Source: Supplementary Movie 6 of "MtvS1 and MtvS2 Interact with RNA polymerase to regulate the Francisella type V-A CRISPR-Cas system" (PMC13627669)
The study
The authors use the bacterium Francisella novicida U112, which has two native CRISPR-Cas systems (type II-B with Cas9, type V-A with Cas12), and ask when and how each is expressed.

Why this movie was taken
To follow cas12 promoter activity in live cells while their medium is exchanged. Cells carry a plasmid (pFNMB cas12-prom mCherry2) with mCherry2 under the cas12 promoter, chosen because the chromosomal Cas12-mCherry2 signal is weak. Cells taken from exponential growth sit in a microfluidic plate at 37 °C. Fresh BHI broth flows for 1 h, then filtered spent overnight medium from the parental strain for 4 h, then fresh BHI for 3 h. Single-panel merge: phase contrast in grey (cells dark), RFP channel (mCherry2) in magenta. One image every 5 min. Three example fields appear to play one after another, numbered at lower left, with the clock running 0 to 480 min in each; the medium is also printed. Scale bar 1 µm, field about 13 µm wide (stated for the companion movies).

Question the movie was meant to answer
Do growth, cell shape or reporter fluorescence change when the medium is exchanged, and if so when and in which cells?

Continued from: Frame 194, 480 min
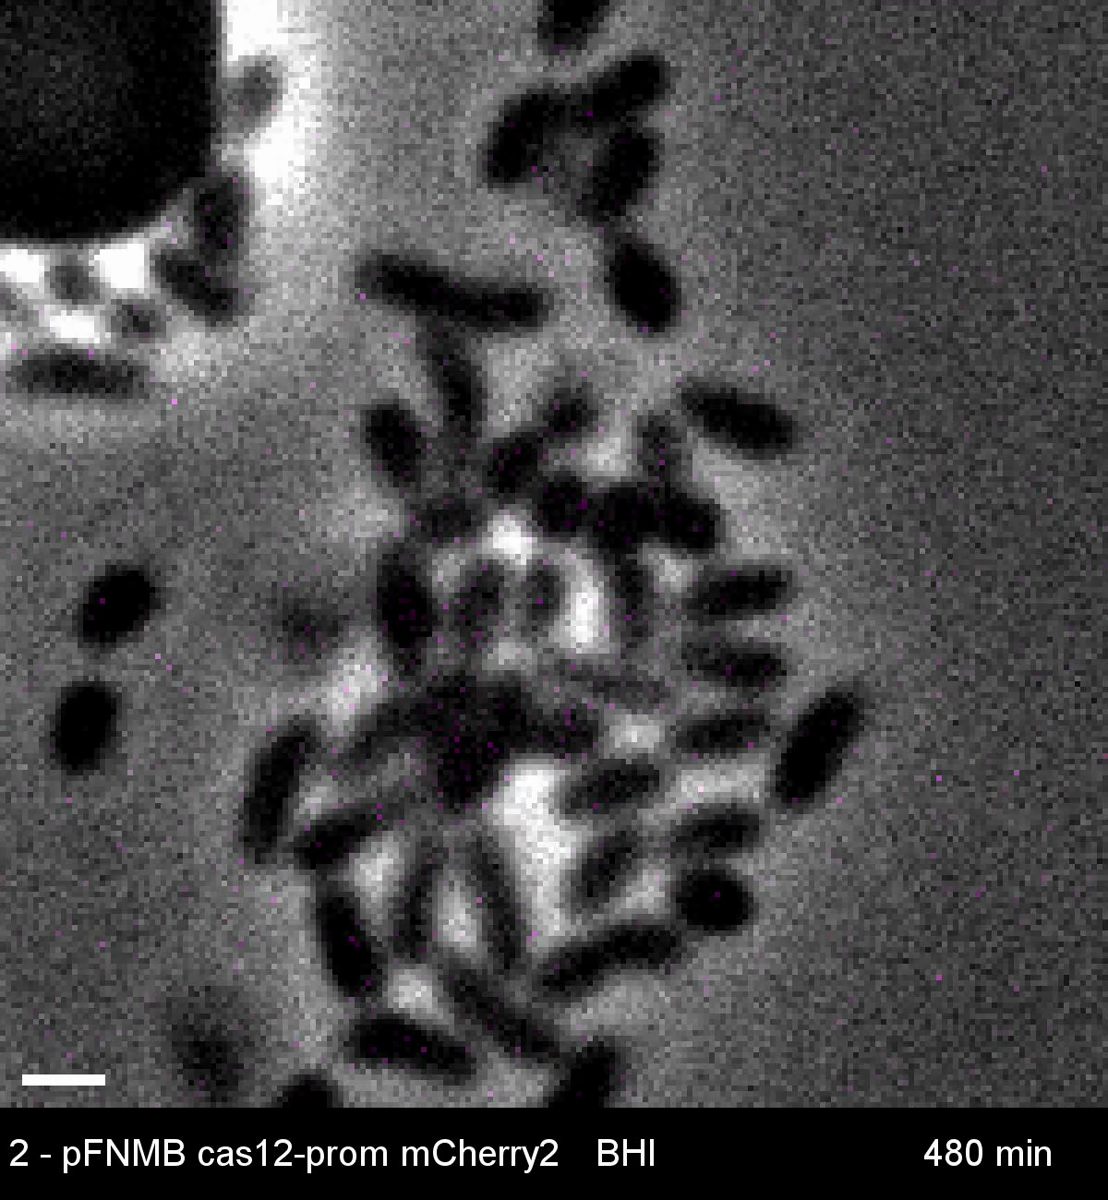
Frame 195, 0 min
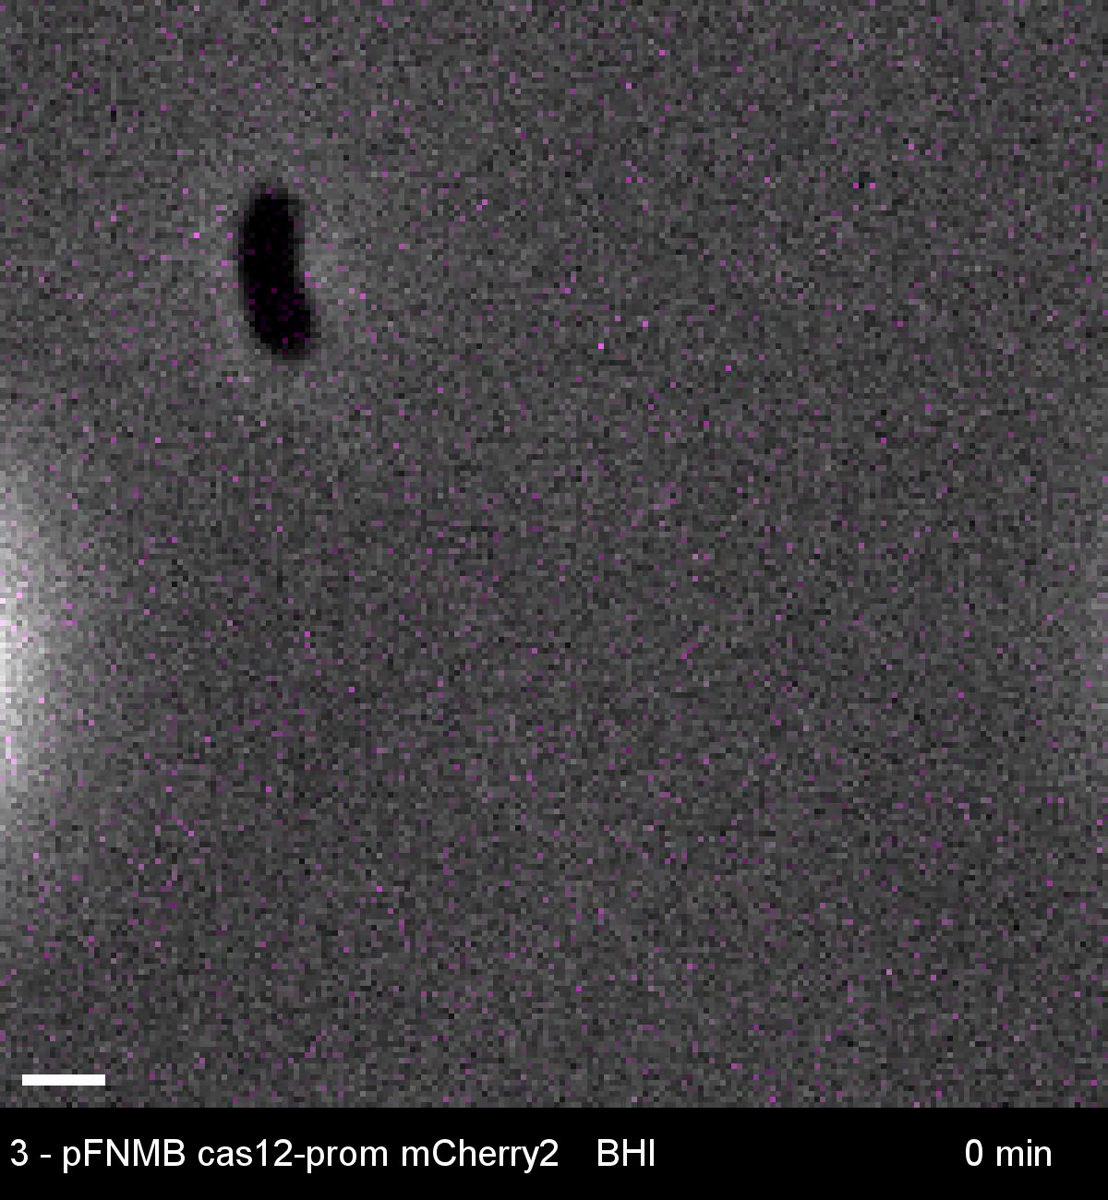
A third field begins here, and its founder is a lone *F. novicida* rod in fresh BHI, so the disappearance of the crowded colony is a change of field, not cell loss. The bacterium is intact and phase-dark, about 2 µm long and 0.8 µm wide, and bends gently near midcell. It is longer than the other founders, and rods in the earlier fields constricted and divided at roughly 2.3-2.4 µm, so this one is probably late in its cycle. The bend is mainly an indentation on one side, which could be an early, hinged division site or simply a curved cell.

mCherry2 is again hardly stronger than the surrounding noise. The few extra specks in the lower half are too sparse to show localised reporter, so cas12 promoter output starts at or near the detection limit in all three fields. Because these may be positions from one run, their agreement may not be independent replication.

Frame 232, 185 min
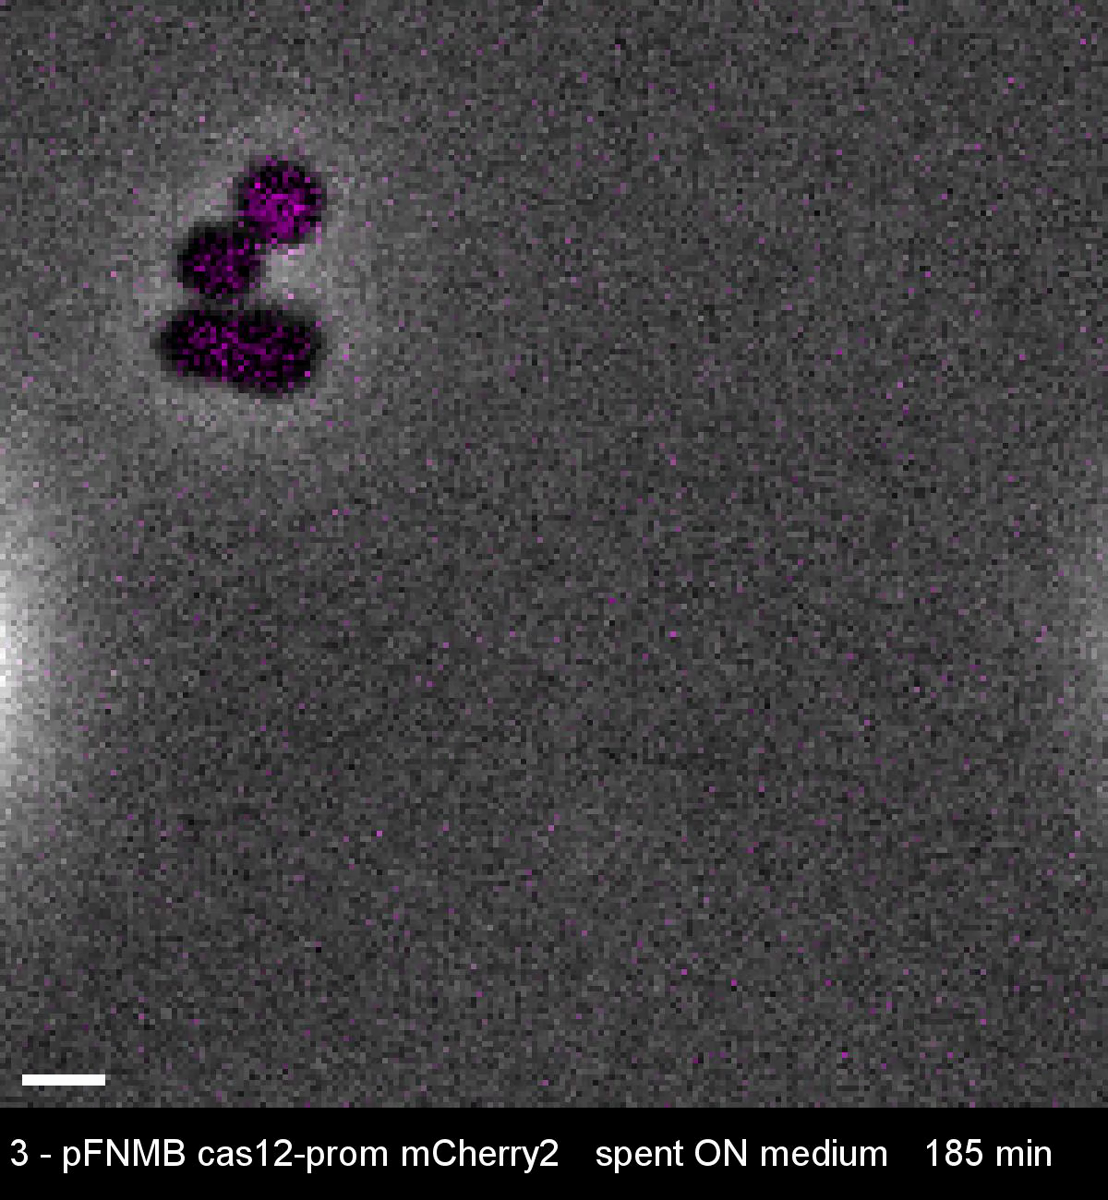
The bacteria complete divisions already under way, then stop growing in spent medium, round up and accumulate mCherry2. The founder is sharply hinged by 30 min and forms two rods by 60 min, the upper one already waisted. By 90 min the upper rod is two short cells. The lower rod appears as two bodies end to end at 70 min, lies flat as a chain about 2.6 µm long by 90 min, and is clearly two-lobed at 155 min. Outline area stops rising at about 75-90 min.

All four bodies then shorten and broaden gradually in place. The upper sisters become nearly circular between about 80 and 120-135 min, their areas unchanged; the lower pair shrinks to about 2 µm while widening from about 0.9 to 1 µm. Such coordinated change at nearly constant area fits true rounding and not tilting. Since the upper sisters round without dividing again, altered wall growth or remodelling is a likelier cause than continued septation.

Reporter is near noise at 90 min, just visible in the upper sister by 100-120 min, and in all four by 155 min. At 185 min that sister outshines its similarly sized twin, more than thickness readily explains, suggesting uneven cas12 promoter output or plasmid dosage.

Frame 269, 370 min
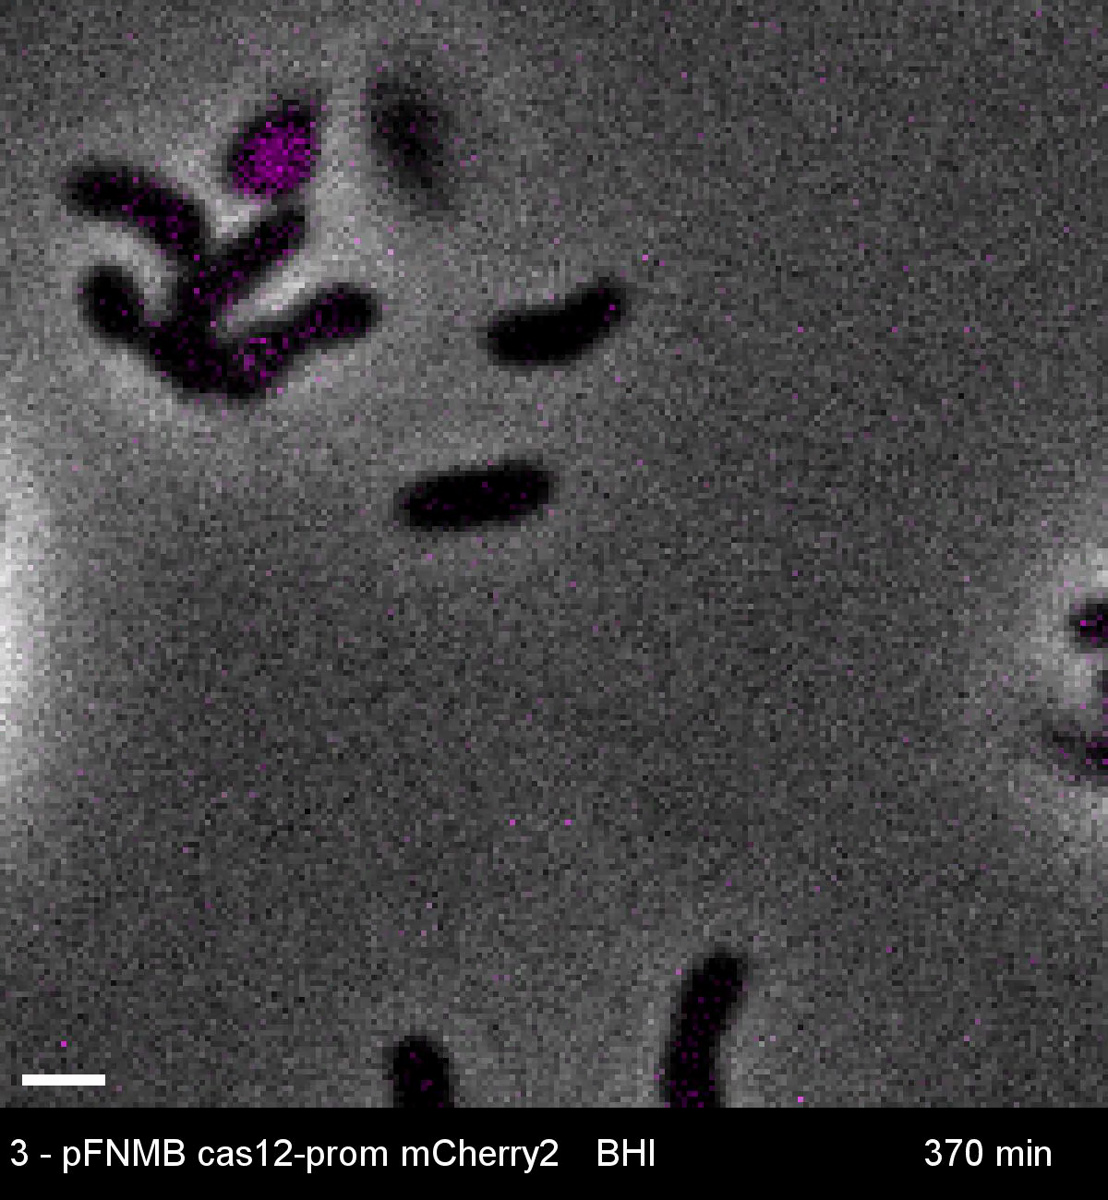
The bacteria build up mCherry2 until spent medium ends, then most regrow as rods in BHI and lose signal, while one stays compact and bright. In spent medium the upper sister levels off after about 225-245 min and the dimmer twin nearly catches up by 265-280 min, so their earlier difference was probably mostly timing. The lower pair packs into a shorter, brighter body.

At 310 min, 10 min into BHI, signal is still high but the lower pair is already lengthening. It unfolds into two rods by 320 min, and the round twin becomes an oval by 320 min, a waisted rod by 330 min and two cells by 340 min. The estimated volume of these regrowing cells rises about 1.6-fold in 40 min, matching a 55-60 min doubling, so the rods come from cocci elongating and completing division, without hidden stacked cells.

The uppermost bacterium stretches into a tapered oval around 355-370 min but enlarges little and still carries strong mCherry2. Delayed regrowth would explain this, and it argues against uniform bleaching or rapid reporter degradation, though an upright posture could hide growth. The rods outside the colony are dim and probably drifted in.

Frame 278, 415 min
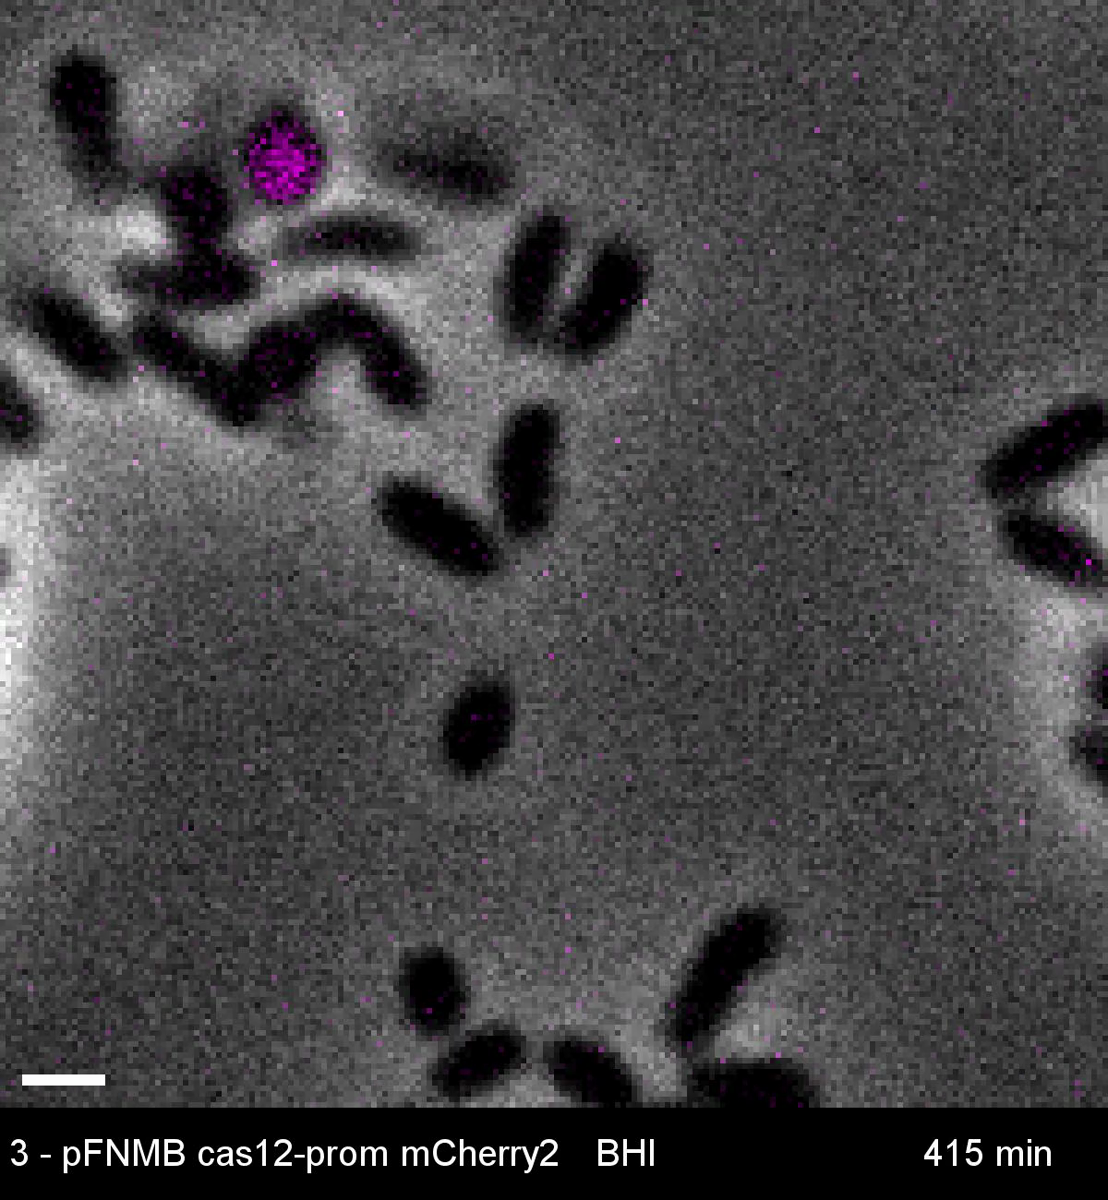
The third field's bacteria split into two growth states in BHI: most lengthen and divide, while one remains a compact, mCherry2-bright body. The horizontal free rod grows from about 1.9 to 2.5 µm by 400 min with a deep waist, then yields two daughters by 410 min. Together these measure about 3.2 µm at 415 min, a mass doubling near 60 min. Its curved neighbour folds at midcell by 390 min, separates by 400 min, and its daughters swing alongside each other. The single oval cell appearing below them at 415 min probably drifted in.

Colony rods also lengthen, and their remaining signal thins toward noise. The bright cell instead goes from oval to a disc about 1 µm across, with no visible division or clear fading 115 min after BHI returned. Delayed regrowth with undiluted reporter is likely, though continued cas12 promoter output is possible. An upright cell could hide elongation, but would probably have divided by now. Its persistence strengthens the case that growth, not bleaching, clears most reporter elsewhere.

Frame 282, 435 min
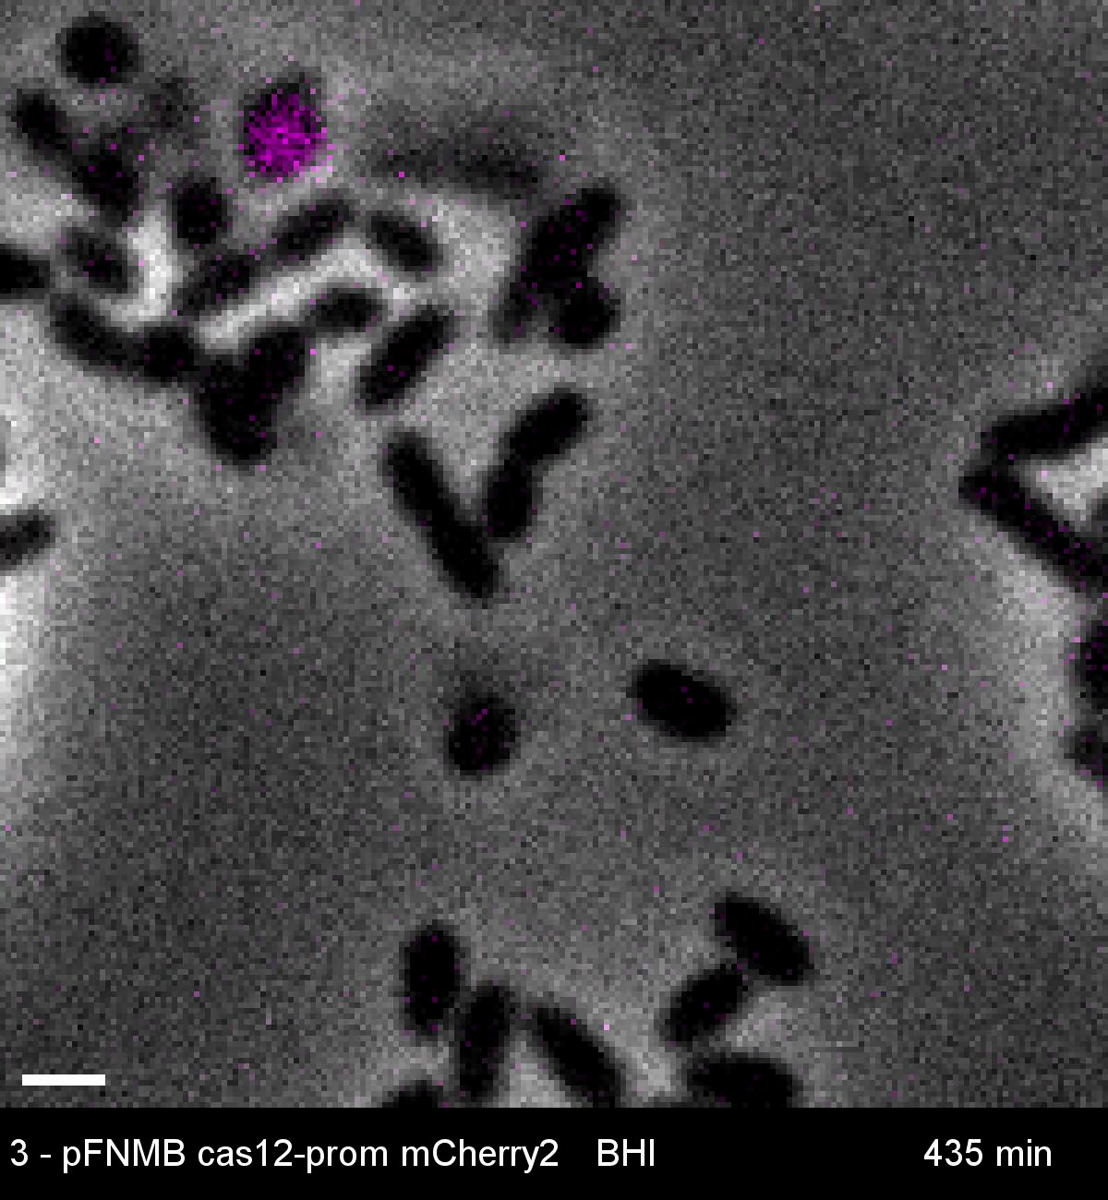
The third field stays split: most bacteria grow and divide in BHI, while the compact cell still holds its mCherry2 without dividing. The curved rod beneath it lengthens from about 1.6 to 2.1 µm and is two cells by 435 min. The arched body below sheds a daughter around 420 min, which then pivots freely. The lowest free rod constricts and splits by 425 min. In the V-shaped pair, one rod lengthens from about 1.8 to 2.3 µm (doubling time near 55-60 min), and the other becomes a hinged, two-lobed body.

The bright cell remains about 1-1.2 µm across with no clear fading 135 min after BHI returned. A similarly disc-shaped cell now appears at the colony's upper edge, probably upright, yet its reporter is near noise. Posture and thickness alone therefore cannot explain the bright cell, which probably holds more mCherry2 through delayed regrowth or continued promoter output. Survival with delayed exit from arrest is plausible, but its viability is untested.

The oval cell appearing at 430 min probably drifted in.

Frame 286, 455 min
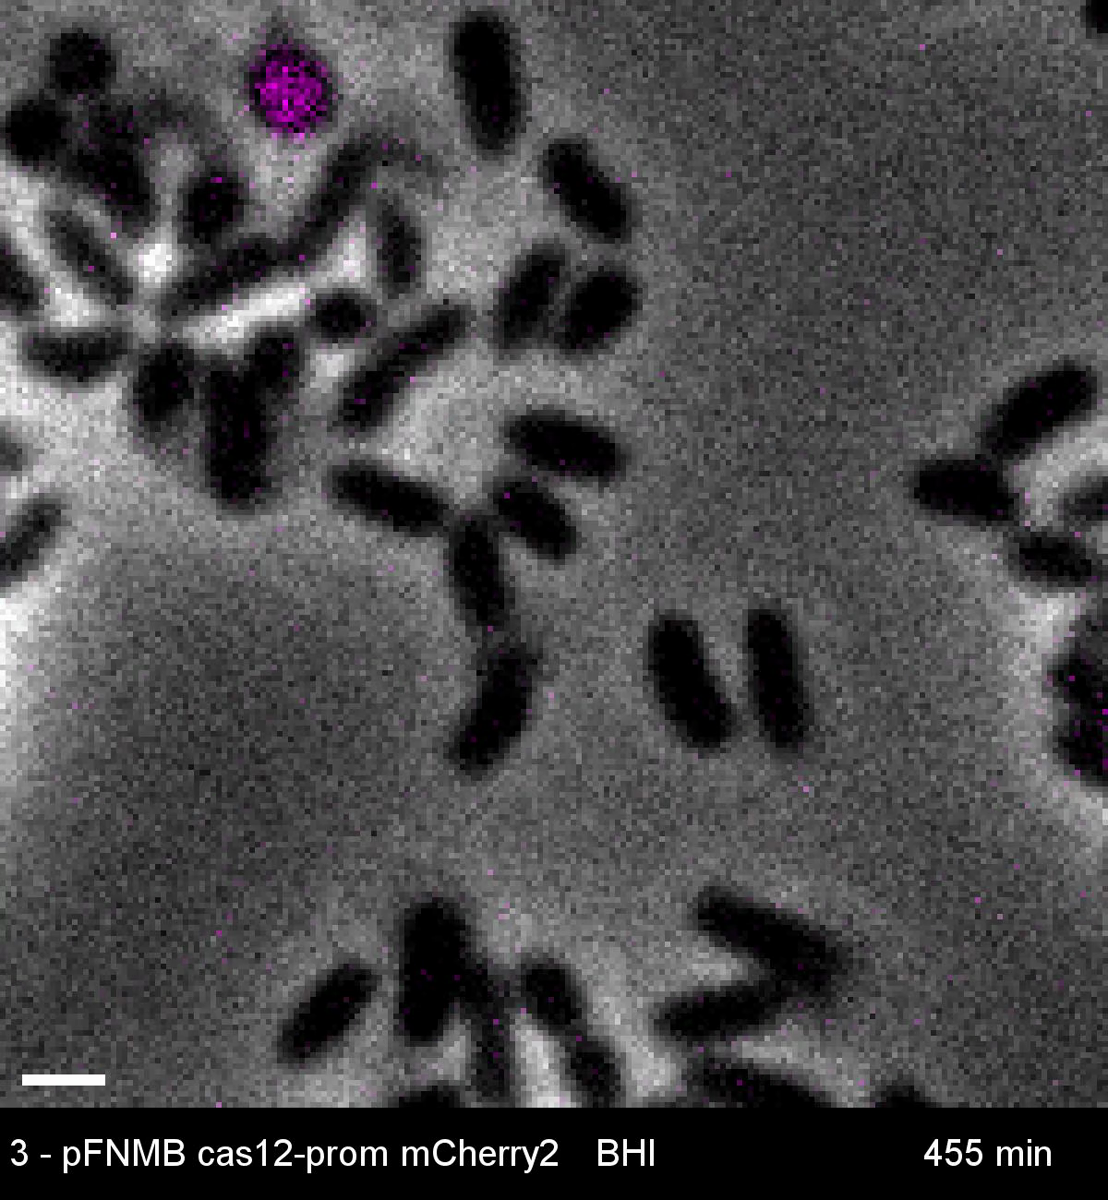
The third field keeps its two states: most bacteria divide in BHI, while the compact cell stays arrested and mCherry2-bright. The V-shaped pair becomes four cells: the hinged rod separates by 440 min, and its partner develops a waist at 440 and splits by 445-450 min. At the colony's right edge, a rod about 2.1 µm long gives up its upper daughter by 445 min, and a rod near the lower edge is two cells by 455 min. A flat colony rod lengthens from about 1.6 to 2 µm, a doubling time near 60 min.

The bright cell shifts about half a micrometre outward but remains a disc, without clear dilution 155 min after BHI returned. Prolonged arrest or nonviability now deserves as much weight as delayed regrowth. By contrast, a dim disc above the colony becomes a 1.7 µm rod between 450 and 455 min, surely tipping over.

The free oval cell's companion appears within 5 min, so it probably arrived or came into focus rather than arising by growth.

